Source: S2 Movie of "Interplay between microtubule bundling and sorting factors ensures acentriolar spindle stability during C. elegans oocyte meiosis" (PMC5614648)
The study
C. elegans oocytes build their meiotic spindle without centrioles. The authors use RNAi, mutants, and live and fixed imaging to ask what two nearly identical kinesin-14 motors, KLP-15 and KLP-16, do in this process. One RNAi clone depletes both proteins.

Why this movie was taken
It is a further example of spindle assembly after klp-15/16(RNAi), alongside another movie that pairs a control with a depleted oocyte. There is one panel and no control in this file. Green is GFP::tubulin (microtubules); red is mCherry::histone (chromosomes). The worm is alive and intact, so neighbouring cells and tissue may also be in view. Spinning disk confocal, 63x; frames are maximum projections of typically 10 to 12 planes 1 µm apart, deconvolved. There are 114 frames; the printed clock runs from 00:00 to 58:32, read as minutes:seconds, so about 31 s per frame. Scale bar 10 µm.

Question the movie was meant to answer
How are microtubules and chromosomes arranged over time in an oocyte depleted of KLP-15/16?

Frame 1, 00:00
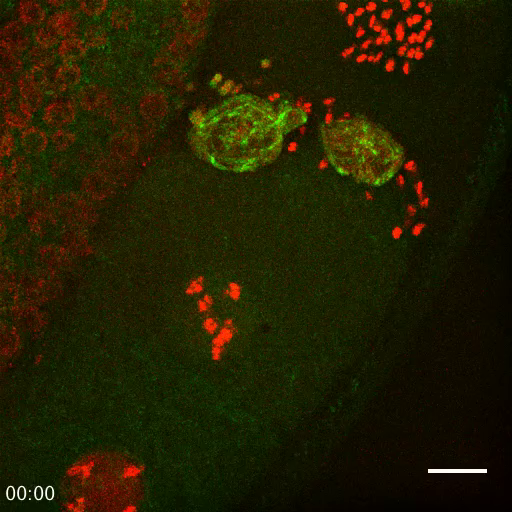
The system is the proximal gonad of a living worm, where oocytes mature in single file toward the spermatheca. In a normal *C. elegans* oocyte the nuclear envelope breaks down, and microtubules form a cage around six bivalents without centrioles. Minus ends are then sorted outward into several nascent poles, which merge into two. KLP-15/16 are kinesin-14s, a family that generally walks toward minus ends and can crosslink microtubules, so depleting both tests whether bundling and sorting depend on them.

The central oocyte appears to have just lost its nuclear envelope. Its condensed bivalents lie loose over roughly 14 µm, about the width of a nucleus, with no clear pool of free mCherry::histone around them. The younger oocyte behind it still has an intact nucleus, filled with soluble histone and with bivalents near its rim. GFP::tubulin is only a diffuse haze in the central oocyte, so no spindle array is yet detectable around its chromosomes.

Compact histone spots near the oocyte's leading end are probably sperm nuclei, with a dense group likely in the spermatheca. Ring-like nuclei alongside belong to less mature germline. Two rounded, microtubule-rich bodies among the sperm are separate from the meiotic spindle; their identity is uncertain.

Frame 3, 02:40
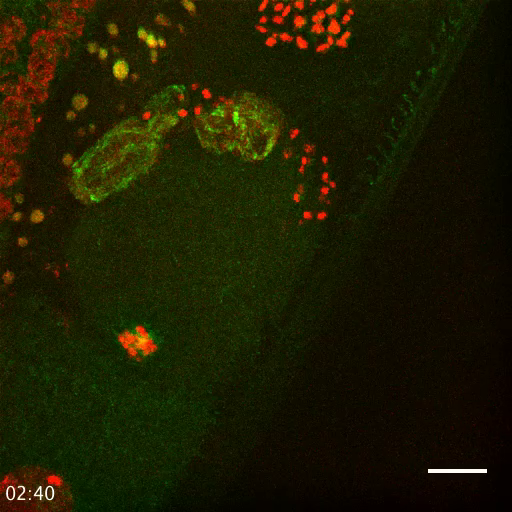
The central oocyte has drawn its scattered bivalents together and begun building microtubules around them, but as a cloud rather than a cage. Most of the gathering happens quickly: within the first 80 s the bivalents go from a loose spread of about 14 µm to a group 7 to 8 µm across, and by 02:40 they are packed into about 7 by 5 µm.

GFP::tubulin first fills a diffuse cloud around the group, then condenses into brighter signal among the chromosomes with a faint fringe outside them. The cloud is probably tubulin entering and starting to polymerise in the old nuclear space, which supports envelope breakdown. KLP-15/16 are therefore apparently dispensable for recruiting tubulin, assuming depletion is strong.

No distinct bundles or poles are resolvable, and this already looks abnormal. The study's control oocyte has a shell of thick bundles about 11 to 12 µm wide by about 3 min on its own clock, with the bivalents loose inside, and cages elsewhere form on average about 80 s after envelope breakdown (PMC7328010). Control bivalents also draw together somewhat, so what stands out here is the tight clump without a shell; a poorly bundled cage may be collapsing onto the chromosomes. The two clocks are not aligned to envelope breakdown, so some delay remains possible.

The younger oocyte keeps its nucleus. The microtubule-rich bodies deform as the tissue shifts, so they are pliable.

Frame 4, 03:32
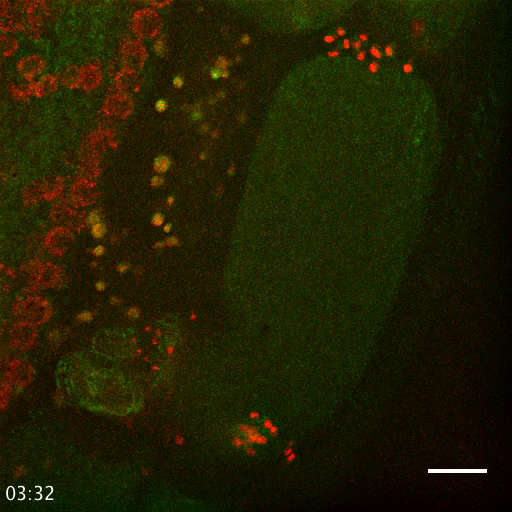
The oocyte is being ovulated: it has pushed past the two microtubule-rich bodies that lay ahead of it and is now a long, smooth cell, roughly 65 µm by 30 µm, with sperm nuclei at both ends. The dense sperm group appears displaced around it, so most of the cell has probably entered the spermatheca. In other work, MSP from sperm triggers gonadal sheath contractions that pull the dilating spermatheca over the oocyte, which would explain so fast a move, within 52 s. Fertilisation normally follows on entry, but it cannot be seen here.

The bodies now lie beside the trailing end, which suggests that they belong to tissue near the spermathecal entrance.

The bivalents stay together as a group about 6 µm across near the trailing end, so their clustering survives the squeeze. Several brighter, compact spots beside them are probably sperm. GFP::tubulin around the bivalents is fainter, but the focal depth has probably changed, so spindle microtubule loss cannot be inferred.

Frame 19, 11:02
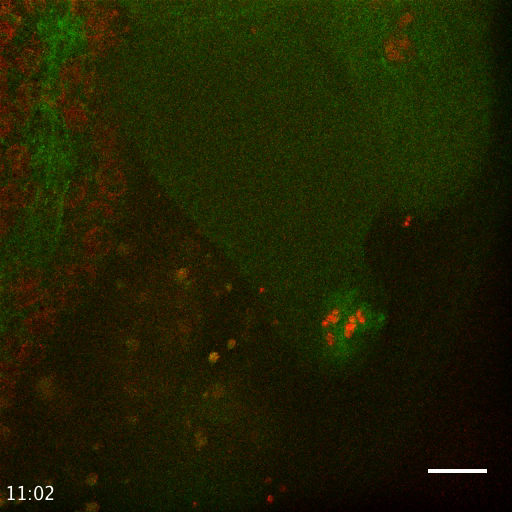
The fertilised oocyte is probably leaving the spermatheca, while its chromosomes gain a microtubule array that has no clear poles. The cell keeps its long shape until about 06:02, then shifts, and by 08:32 it widens beside a brighter neighbour with a histone-positive nucleus, probably an older embryo in the uterus. Its tapered trailing end, which carries the chromosomes, is probably still in the spermathecal outlet. Contraction of the spermatheca would drive this exit, and it supports the earlier reading of ovulation.

GFP::tubulin recovers around the bivalents by 07:02 and fills the gaps between them by 08:32, so microtubules persist or assemble through passage. The array is now a diffuse cloud about 12 to 14 µm across, with a small side projection. The bivalents stay separated over about 7 µm without a shared axis. This would fit weak bundling and sorting without KLP-15/16, since controls are usually multipolar or bipolar around now, but a delay is also possible.

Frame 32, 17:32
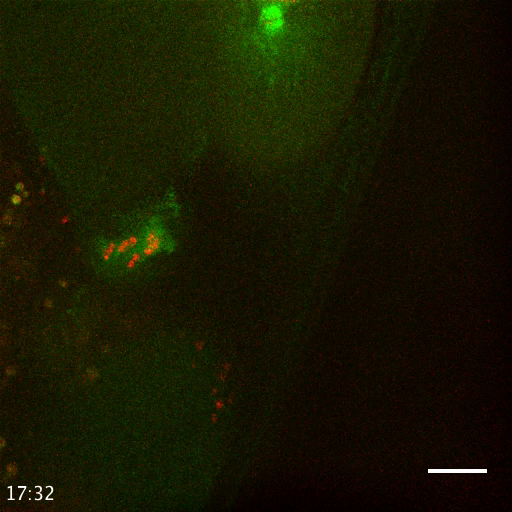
The oocyte's chromosome array lengthens without resolving into a bipolar spindle. Between 11:02 and 15:32, its diffuse GFP::tubulin cloud becomes an elongated, mesh-like array about 15 µm long. By 17:32 it is densest at one end, with two ragged projections but no matched, focused poles. The bivalents, several now visible as paired lobes, spread along about 10 µm of it rather than forming a compact metaphase plate. Some lie roughly parallel, so local microtubule contacts probably orient them even though global sorting fails. A control would usually be bipolar by now, which weakens the simple-delay explanation, although squeezing of the tapered cell end could also stretch the array.

The neighbouring embryo builds bright centrosomal asters by 13:02, with two poles flanking condensed chromosomes by 15:32, probably its first mitosis. If it is similarly depleted, centrosomes can organise microtubules there with little KLP-15/16, placing the greater dependence in the acentrosomal oocyte.

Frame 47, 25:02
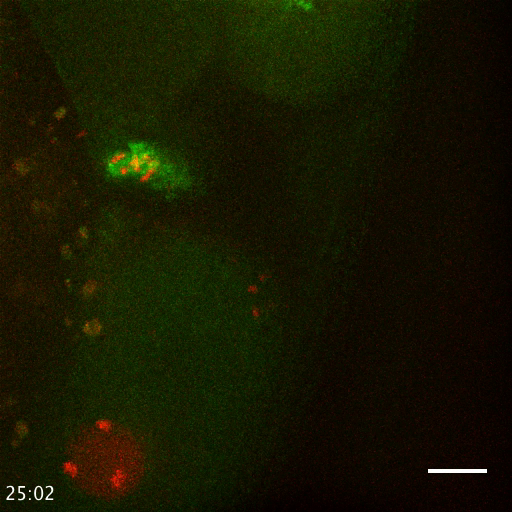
The oocyte gathers its microtubules into a denser, shorter array but still builds no bipolar spindle. The loose mesh, 14 to 15 µm long around 18:02, draws in gradually to about 13 µm at 21:02 and 10 to 11 µm by 24:32, while GFP::tubulin between the bivalents stays bright. From 19:02 to 21:02 several bivalents lie side by side in roughly parallel rows, then tilt apart by 22:32. Local ordering therefore seems possible but unstable, probably because without KLP-15/16 the microtubules are not bundled into a lasting shared axis.

At 25:02 GFP::tubulin is bright between bivalents spread over about 7 to 8 µm, with a ragged edge and no focused poles. A faint extension on one side appears in this frame only, as the tissue shifts, so it is probably a smeared image of the array rather than new microtubules. There is no clear separation into two chromosome sets, so anaphase is not evident.

The neighbouring embryo finishes its mitosis: by 19:32 a compact histone mass sits beside the visible aster, where chromosomes had lain loosely between two poles at 17:02, and the aster then broadens and breaks up by 22:32, which fits centrosome disassembly late in division. Its other half is out of view. The next oocyte keeps an intact nucleus, so it has not yet begun maturation.

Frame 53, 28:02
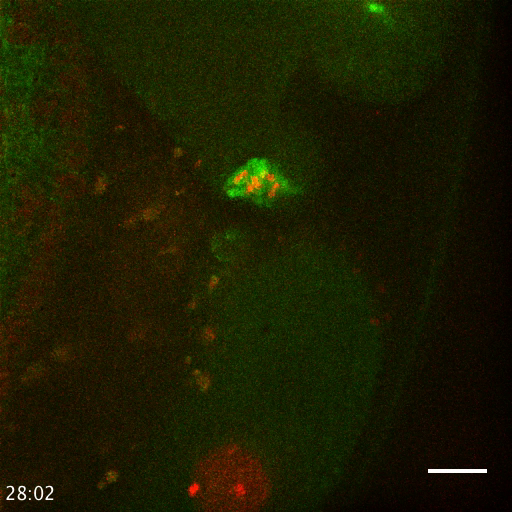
The oocyte draws its microtubules tighter around the bivalents, yet they still fail to resolve into two poles. From 25:32 to 27:32 the array stays rounded, going from about 11 µm to 10 µm across. At 28:02 it looks about 13 µm long with a faint taper on one side, but the tissue has just shifted by several micrometres and the taper is as faint as the one-frame extension at 25:02, so it is probably smeared signal rather than a nascent pole.

The bivalents lie as separate short rods in a loose row about 7 to 8 µm long, with microtubules running between them. Their order persists through several frames although their tilts differ, so contacts along each bivalent probably hold them without a global spindle axis. They have not separated into two sets, so anaphase is not evident.

The cell itself has not cleared the outlet. The end that holds the array is now a rounded bulge beyond a narrower waist, with the spermathecal-entrance bodies and the next oocyte just behind it. The waist is probably the spermathecal-uterine valve, so the array probably still sits in the spermatheca some 24 min after ovulation, whereas a wild-type oocyte filmed elsewhere completes passage within a few minutes (PMC7340503).

In the neighbouring embryo, a compact tubulin focus comes into view at its edge; a small centrosome or a midbody could look like this.

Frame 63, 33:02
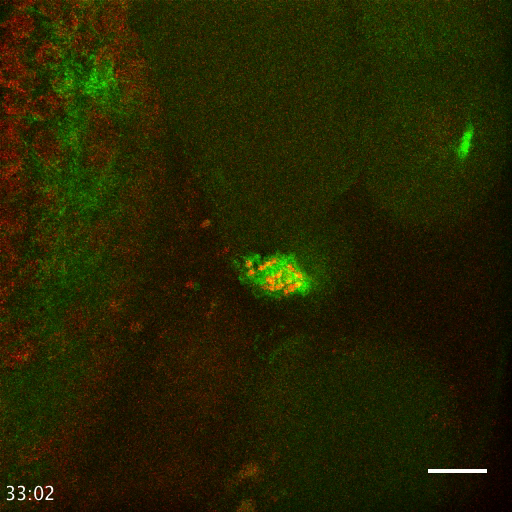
The oocyte keeps one compact array without poles, and its apparent break-up at the end of this interval is probably tissue movement. From 29:02 to 31:32 the array stays rounded, about 9 to 10 µm across, with bivalents as a few thick rods, so the longer, tapered shape at 28:02 did not become a stable axis.

At 32:32 the array suddenly appears as two pieces spanning about 15 µm, and at 33:02 as a 15 µm mass with many small histone bodies, some in short parallel pairs. Separase splitting homologs could multiply the bodies, but the whole tissue moves about 40 µm between these two frames, and the embryo's round tubulin focus turns into a double spot and then a bar at the same times. The bodies are therefore best read as repeated images of the same bivalents caught at different depths, not anaphase. The array's microtubules persist without KLP-15/16 but remain unsorted.

In the neighbouring embryo, the focus is a small star of fanning microtubules beside a hazy, nucleus-sized histone patch from 29:02 to 31:32. That favours a centrosome next to a re-formed nucleus after the division, rather than a midbody. The next oocyte still has its nucleus at 31:32.

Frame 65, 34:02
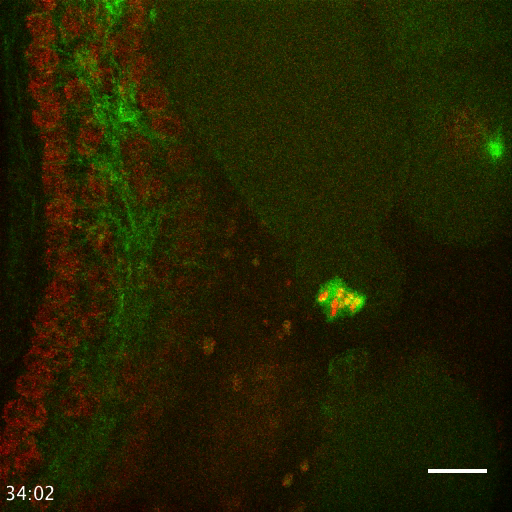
The oocyte still holds its bivalents in one disordered array once the tissue settles. By 33:32 the array is compact again, and at 34:02 it is an irregular body about 8 to 9 µm across, containing a few thick rods and paired lobes at mixed angles. Dense GFP::tubulin lies between and beyond them, with blunt corners but no opposed poles. Homologs that had parted would not plausibly rejoin within 30 s, so the bivalents have probably stayed intact throughout. Without KLP-15/16 the microtubules can therefore persist and hold the chromosomes for over half an hour, yet they remain unsorted.

The neighbouring embryo's tubulin signal is a compact focus with short fringes beside a hazy histone patch, probably an interphase nucleus with its centrosome.

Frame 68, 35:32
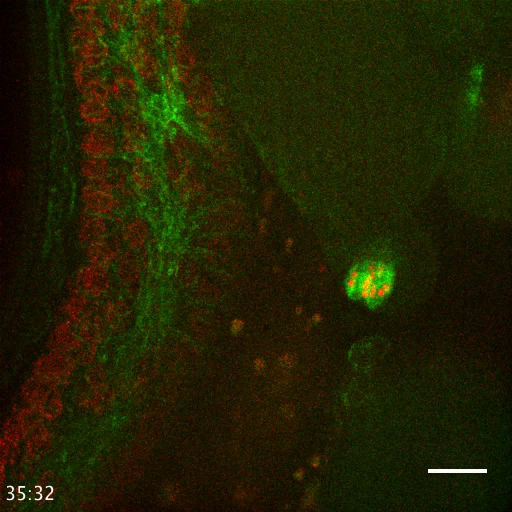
The oocyte keeps its microtubules in one compact, rounded mass, and KLP-15/16 depletion still leaves it without poles. At 34:32 GFP::tubulin fills about 8 to 9 µm; the blunt corners at 34:02 and 34:32 smooth out by 35:02, so they were not poles becoming established. At 35:02 and 35:32 the mass looks wider, about 11 by 8 µm, with a faint haze on the side facing the cell body. Small granules and the embryo's tubulin focus appear doubled in the same frames, so the haze is probably blur from tissue movement rather than sparse outer microtubules.

The bivalents seem to go from mixed angles to several roughly parallel rods by 35:32, with microtubules in the lanes between them. Local contacts along chromosomes could produce such side-by-side order, but repeated images of one rod would look similar here, so this is weak evidence. No two sets move apart.

The neighbouring embryo shows two tubulin foci on opposite sides of a round nucleus at 34:32. They are probably separated centrosomes preparing the next mitosis.

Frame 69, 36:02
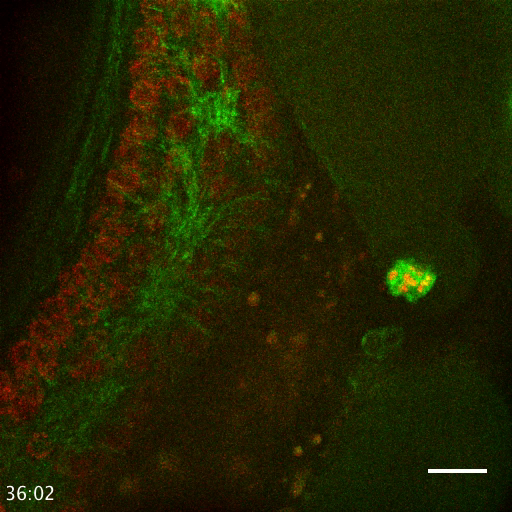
The oocyte keeps its microtubules in one compact, unpolarised mass, with no real advance in 30 s. GFP::tubulin fills about 9 by 7 µm and extends slightly past the bivalents on most sides, and the edge is scalloped rather than drawn into poles. The bivalents appear as about half a dozen short bodies at mixed angles. The parallel rows at 35:32 have gone, which fits their being partly a movement effect, although rotation could also have hidden real order. The germline, oocyte array and small neighbouring cells have shifted by different amounts, up to about 10 µm, so the worm probably bent or its gonad contracted. The chromosomes stay packed together through this shift, so without KLP-15/16 the array still seems to hold them as a unit, though it does not sort them.

The embryo's tubulin focus has moved almost out of view.

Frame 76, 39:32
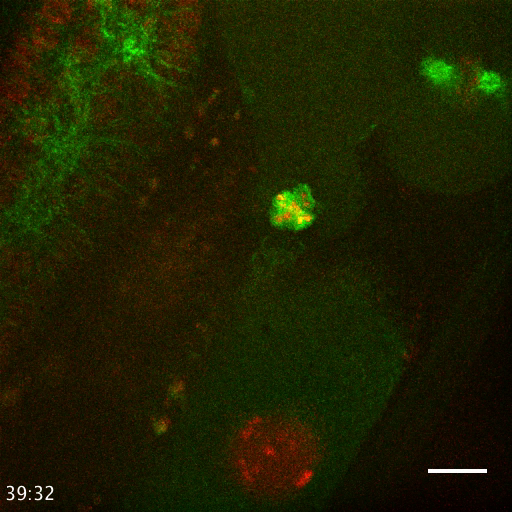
The oocyte still holds its chromosomes in one unpolarised microtubule mass about 8 to 9 µm across, some 36 min after ovulation, when a control would usually have finished anaphase I (about 21 to 35 min after envelope breakdown, PMC7328010). By 38:32 the bivalents lie in a loose rosette with microtubules filling the gaps. From 39:02 the array pushes out a blunt lobe on one side, and at 39:32 a dim histone body sits inside it, sheathed in GFP::tubulin. This is probably one bivalent carrying its own microtubules slightly away from the others. Without KLP-15/16, local chromosome–microtubule contacts seem to persist while little joins them into a shared axis, although array rotation could also expose the lobe. No second chromosome set separates.

Tissue movement brings the neighbouring embryo back into view, with two broad tubulin foci about 9 µm apart flanking hazy histone, so its centrosomes are entering another mitosis. The next oocyte keeps soluble histone in an intact nucleus, so its maturation has not begun.

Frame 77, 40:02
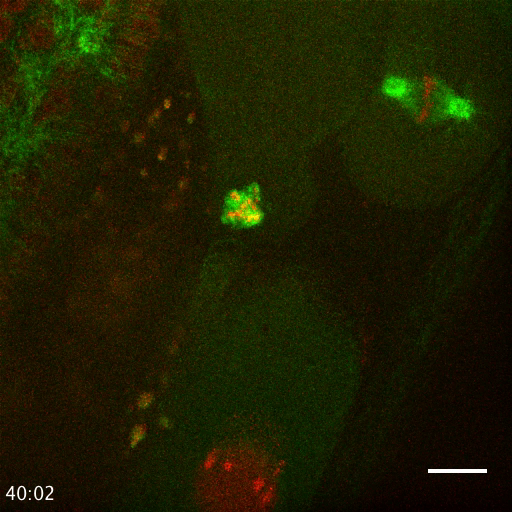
The neighbouring embryo now has a full mitotic spindle: two broad centrosomal poles about 12 µm apart, microtubules reaching inward from each, and chromosomes aligned in a straight metaphase plate nearly 8 µm long between them. Chromosomes are unlikely to congress from a hazy mass in 30 s, so the cell was probably already in prometaphase or later at 39:32, and tissue movement of about 8 µm brought its spindle into better view.

The oocyte, in the same tissue, still lacks poles or a plate. Its array stays about 7 to 9 µm across, with a ragged edge and bivalents at mixed angles. The side lobe persists, narrower and still holding faint histone, which supports one bivalent sitting in its own microtubule sheath. Whether this embryo is depleted is not shown, but another klp-15/16(RNAi) embryo filmed for the study also builds a bipolar spindle and divides. Centrosomes can therefore probably supply the bipolar organisation that oocyte microtubules apparently cannot achieve without KLP-15/16.

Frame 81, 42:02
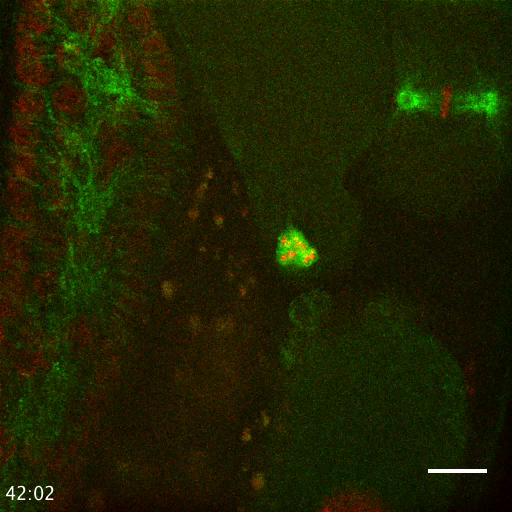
The oocyte still holds its bivalents in one microtubule mass without an axis, while the neighbouring embryo maintains an orderly metaphase. The oocyte's side lobe is gone by 40:32, so that bivalent either drew back in or was hidden by rotation, and the lobe was not the start of a lasting pole. By 42:02 the array is roughly triangular, about 7 µm across, with GFP::tubulin filling the gaps among histone bodies, several of them paired. Its blunt corners are new and unfocused, so they are weak evidence for poles. No chromosome sets separate.

The embryo's poles move from about 11–12 µm apart to 13–14 µm by 41:02, then hold, probably through spindle elongation or a flatter view. Its chromosomes stay in one plate, so anaphase has not visibly begun. One pole looks hollow at 42:02, consistent with microtubules anchored in a shell of pericentriolar material. The oocyte lacks such centrosomal organisers and probably depends more on KLP-15/16 to align its microtubules.

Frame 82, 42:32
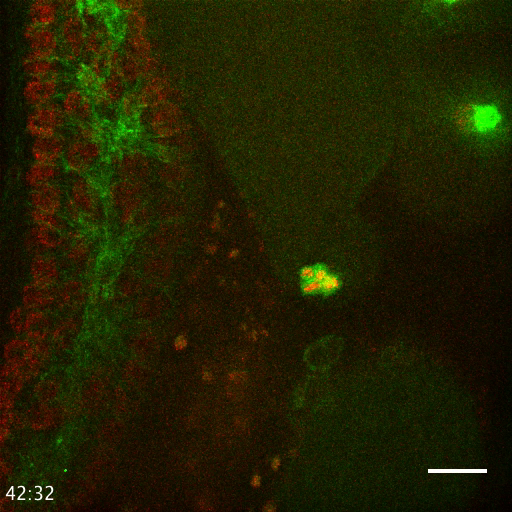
The oocyte still keeps its bivalents together in one unpolarised microtubule mass, about 7 µm by 5 to 6 µm. The blunt corners at 42:02 have given way to a lobed edge, so they were not poles becoming established. GFP::tubulin runs between a few compact histone bodies and one rod at mixed angles, and the brightest lobe probably contains overlapping bivalents. The array travelled about 7 µm with the surrounding tissue, and the germline nuclei are sharper, so the worm probably moved and changed depth. Rotation could therefore explain the new shape, while the array's cohesion again survives the movement.

The embryo's side-on metaphase spindle is no longer visible. A very bright tubulin focus, about 5 µm across with faint histone beside it, now appears, with another focus at the edge of view. These could be a tilted spindle or centrosomes of another cell; because the view changed, they are not evidence of anaphase.

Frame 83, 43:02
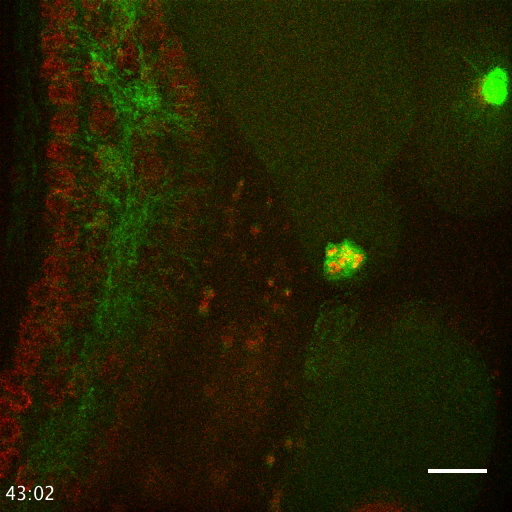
The oocyte still holds its bivalents in one microtubule mass without an axis. GFP::tubulin now makes a rounder array about 7 µm across, reaching about 1 µm beyond the chromosomes on several sides, but its edge is scalloped and no pole emerges. Four or five histone bodies lie at mixed angles with microtubules between them, and the rod seen at 42:32 is gone. The array travelled about 5 µm with the tissue, so it probably turned, and its flatter shape at 42:32 need not mean that microtubules have grown since.

The embryo's tubulin focus enlarges from about 5 µm across to an oval of 4 by 6.5 µm. It sends out fine astral microtubules and keeps faint histone along one long side, which favours a centrosome. In other *C. elegans* embryos, cortical pulling flattens centrosomes this way late in mitosis, but overlap of two foci or movement during the z-stack could also lengthen it. With no second chromosome set visible, anaphase there remains unproven.

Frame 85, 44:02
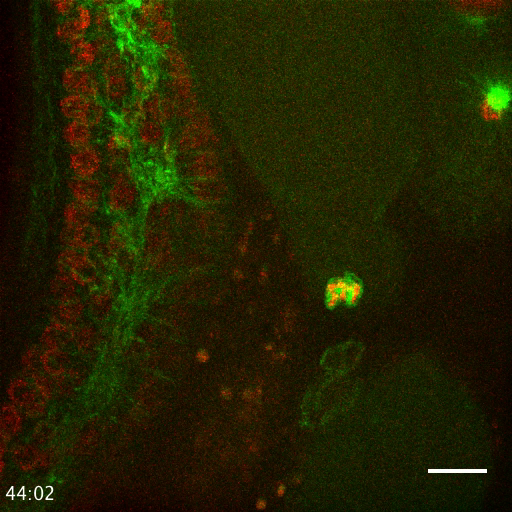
The oocyte's bivalents now bend into an arch inside a smaller, tighter array, still without two poles. The GFP::tubulin mass flattens to about 7 by 5 µm at 43:32, then becomes about 6 µm across with a notch on one side. Its fringe thins, and chromosomes reach the edge at one flank. Two histone arms run roughly parallel, about 4 µm apart, with microtubules between them, but histone still joins them at the closed end. Normal oocyte spindles shorten before anaphase and then fill the gap between chromosome sets with microtubules, so this could be an early attempt at separation. More side-by-side order, or rotation as the tissue moves about 5 µm, is equally plausible. A gap that persists and widens would favour anaphase.

The embryo's tubulin focus is round again, about 4 µm across, with clearer, compact histone beside it. That weakens my suggestion of a centrosome flattened by cortical pulling; overlap or movement better explains the oval at 43:02.

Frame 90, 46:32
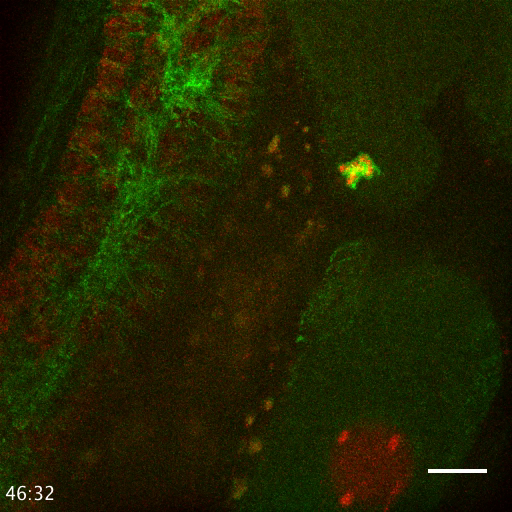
The oocyte's microtubule array is shrinking around its bivalents, still without an axis, and the arch at 44:02 did not develop into separation. The area filled by GFP::tubulin falls from about 50 µm² at 39:32 to about 34 µm² at 44:02 and 28 µm² at 46:32, while the brightest microtubules stay as bright, so fading or poor focus is unlikely to explain it. Control and other depleted oocytes filmed for this study also shrink their spindles just before anaphase, so late, slow cell-cycle progression is a plausible cause.

The arms of the arch persist at 44:32, but by 45:32 histone bodies sit at several corners around a GFP::tubulin-filled centre, and the gap never widens between two sets. By 46:32 the array is star-shaped, about 7 by 5 to 6 µm, with chromosomes reaching its edge and short microtubule tufts pointing several ways. Individual bivalents probably carry their own microtubules outward, as poor bundling without KLP-15/16 would predict. The tissue moved about 12 µm in the last 30 s, so rotation or smearing may contribute.

That movement brings the next oocyte's nucleus back into view, about 14 µm across, with soluble histone and bivalents at its rim, so its envelope remains intact. In the neighbouring embryo, histone forms a rounded patch beside the tubulin focus by 45:02, possibly a re-forming nucleus after mitosis, but it leaves view before this can be tested.

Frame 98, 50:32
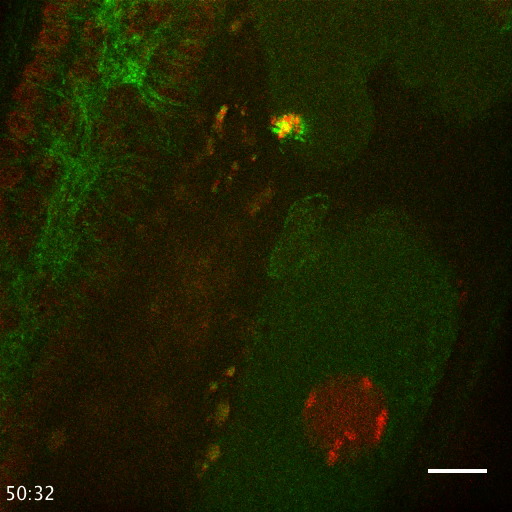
The oocyte's array is gaining its first side-to-side polarity, though still no bipolar spindle. The star shape at 46:32 persists as a lobed, notched mass until 48:02. A small tuft on the side facing the cell interior appears from about 47:32, and by 49:02 short separate bundles reach past the chromosomes there while mCherry::histone lies toward the nearby cell edge. At 50:02 a ragged GFP::tubulin bundle reaches about 3 µm inward, and by 50:32 it has become several small tufts on the same side. The whole array is about 6 to 7 µm across and has stopped shrinking for now.

Microtubules are probably being bundled locally by other crosslinkers. In another klp-15/16(RNAi) oocyte filmed for this study, short SPD-1::GFP tufts radiate from clustered chromosomes before they part, and reviewed work assigns anaphase bundling to SPD-1 when KLP-15/16 are missing (PMC6136686). SPD-1 is not labelled here, so late cell-cycle progression easing the need for KLP-15/16 is a guess. Tissue movement could also exaggerate the offset between the two markers or turn the array. No second chromosome set appears, so anaphase remains unproven.

The next oocyte's nucleus stays intact, with bivalents near its rim, so that cell still has not begun maturation.

